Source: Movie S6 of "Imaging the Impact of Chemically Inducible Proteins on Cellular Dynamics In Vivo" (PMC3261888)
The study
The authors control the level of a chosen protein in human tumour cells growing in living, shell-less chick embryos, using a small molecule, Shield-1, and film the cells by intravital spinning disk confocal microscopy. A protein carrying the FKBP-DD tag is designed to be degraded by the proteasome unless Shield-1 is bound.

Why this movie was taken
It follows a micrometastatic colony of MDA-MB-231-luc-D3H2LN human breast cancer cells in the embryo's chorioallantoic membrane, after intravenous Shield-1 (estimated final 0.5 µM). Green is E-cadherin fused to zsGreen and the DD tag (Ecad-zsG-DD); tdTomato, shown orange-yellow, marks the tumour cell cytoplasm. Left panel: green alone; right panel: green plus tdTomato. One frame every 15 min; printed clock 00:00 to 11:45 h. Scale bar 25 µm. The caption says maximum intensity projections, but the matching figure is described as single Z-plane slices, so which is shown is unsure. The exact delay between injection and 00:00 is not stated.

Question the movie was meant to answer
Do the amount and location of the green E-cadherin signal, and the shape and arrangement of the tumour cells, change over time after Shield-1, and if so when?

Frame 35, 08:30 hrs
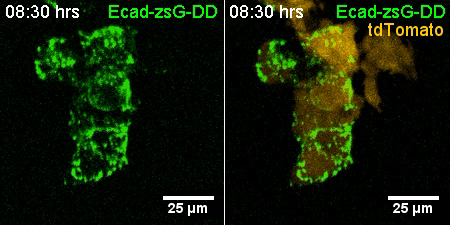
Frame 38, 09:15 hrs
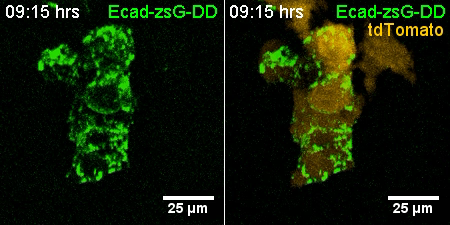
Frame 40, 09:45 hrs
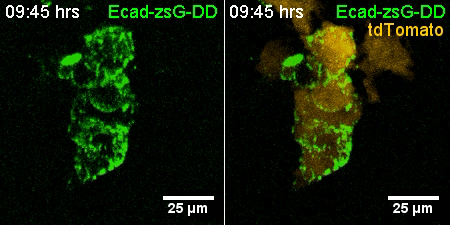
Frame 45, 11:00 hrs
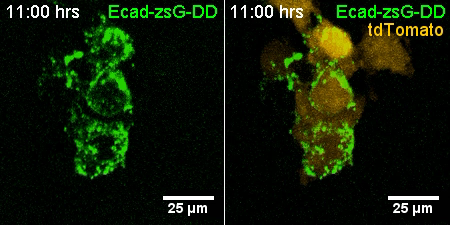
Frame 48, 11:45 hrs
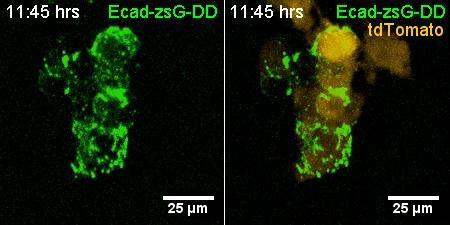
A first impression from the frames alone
Scattered E-cadherin collapses into one dense bar within about 45 minutes, leaves the rest of the cell almost bare, and later splits. Seen: patches at 09:00 compact by 09:30 into a dense mass and by 09:45 into a solid bar about 10 µm long; the tdTomato body is smooth, round and dim with little other fusion protein. The bar bends, sheds a lower clump by 11:00, and is two clumps at 11:45. The notes record a halving of the cell's displayed fusion signal. Known: cross-linked surface receptors can be capped by cortical actin flow, and zsGreen is tetrameric. Inference: this may be tag-assisted capping, a new contact plaque, or zippering against an unlabelled partner. The signal loss may be removal, loss from focus or display saturation.

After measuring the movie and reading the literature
Scattered E-cadherin gathers into one short-lived bar
On one rounded tumour cell at the colony edge, scattered patches of an engineered adhesion protein gathered within about 45 minutes into one bar beside a dim neighbouring object, and the bar broke up again within about two hours.

What is untested comes first. No actin, myosin, surface or monomeric-tag control was filmed, and no z-stack is available, so the cause cannot be settled. The one general trigger that could be tested, pulling in of the cell edge, mostly failed: in the other colony with clear caps (S4), 3 of 12 pull-ins came with a gathering step, and 3 of 6 gathering steps came without a pull-in. Frame-to-frame changes do not correlate.

What is seen is solid but small. On one flank cell, patches begin joining about 08:15 and between 09:00 and 09:45 become a bar about 9 x 4.6 µm. The largest patch reaches 55-61% of the cell's displayed signal, from 20% or less, and bright pixels elsewhere on the body fall by 89%. The bar breaks at about 10:30-10:45 and is three clumps by 11:30-11:45; later the remnants scatter. It happened in 1 of 4 regions of this colony.

The halving of signal is not evidence of protein loss. The bar is near display saturation, and the movie is probably a projection, judged against the hollow single-slice cells in Fig 7C. The flank cell's tdTomato dims while the colony's does not, so rotation or a shift in depth remains possible.

In S4, scattered clumps on one cell become a cap in a single 15-minute step at 09:45 and 13:15, and the first disperses. Those two coincide with large pull-ins of the cell's upper edge, but other pull-ins do not give caps. zsGreen without E-cadherin is mostly diffuse in the S3 frames viewed, which makes the tag alone an unlikely cause; it may still help E-cadherin cluster.

Gathering of existing clusters, perhaps by cortical flow, is the leading reading at about 0.45. A new contact plaque with the dim, green-rimmed neighbour is next at 0.25, then rotation or depth, and an internal pool, which the perinuclear signal in Fig 4A makes conceivable.

The paper's figure samples 6 and 12 h, calls the flank cell's 6 h signal a junction and misses the event. The nearest paper opened describes reversible E-cadherin dots and merging junctions in transformed cells. What remains new is one short-lived, nearly complete gathering on one cell in living tissue. It is a caution about reading bright bars in stills as stable junctions, not a general rule.

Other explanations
1. New junction plaque or zippering with the dim neighbour: about 0.25. For: bar abuts a roughly 9 µm green-rimmed disc with tdTomato about 10 (background 0.7, flank 32). Against: compaction starts over the body; S4 caps sit at margins without a labelled neighbour, though an unlabelled host partner is possible.
2. Rotation of a patch-covered face to edge-on, or local depth change: about 0.15. For: flank tdTomato dims and signal falls. Against: patches fuse first; Fig 7C single-slice cells look hollow where the movie shows interior puncta, so the movie is probably a projection, which weakens focus loss but not rotation.
3. Intracellular gathering of the fusion (vesicles or a perinuclear pool): about 0.1. For: Fig 4A shows bright clumps near nuclei in vitro after 24 h at 1.0 µM. Against: bar lies at the cell edge and earlier patches trace the outline.
4. A thin or dim overlying cell withdraws: about 0.05. For: early puncta lie outside the tdTomato outline.
Mitosis: no daughters seen. Pure display artefact: rejected, saturation cannot make patches converge.

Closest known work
Nearest: PMC4514802 (opened at passages). GFP-E-cadherin in transformed IAR-6-1 cells: transient dots in protrusions, large junctions at sides and rear, side junctions that could merge. Same: reversible dots and merging into large structures. Differs: culture on a normal monolayer with known cadherin partners. Left as new: near-complete gathering of a cell's visible E-cadherin into one short-lived bar, filmed in living tissue, on one cell.
PMC3619129 (opened at passages): PSGL-1, flotillins and ERM proteins cap in the T-cell uropod; latrunculin abolishes active-ezrin caps, Rho-kinase/myosin inhibition reduces some. Differs: leukocytes, chemokine, not a cadherin.
PMC4612716 (opened at passages): DsRed-tagged cadherin tails disturb endogenous E-cadherin; no cap in passages seen.
Abstract only: PMC7132200 (E-cadherin falls on mitotic rounding), PMC2656544 (E-cadherin in MDA-MB-231), PMC4709331 (intravital FRAP).

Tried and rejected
Retraction as a general trigger: narrowed after the whole-movie S4 count (3 of 12). Correlation of frame-to-frame changes: none. General behaviour of the colony: rejected, 1 of 4 regions. Tag alone forming caps: no example in 4 frames of S3. Duplicate frames or field-wide focus/gain step: none. Saturation as sole cause: rejected, but it bars claims about total protein. Mitosis: no daughters. S4 upper-margin measure has limits: the bottom margin is clipped by the mask, so drift was not removed.

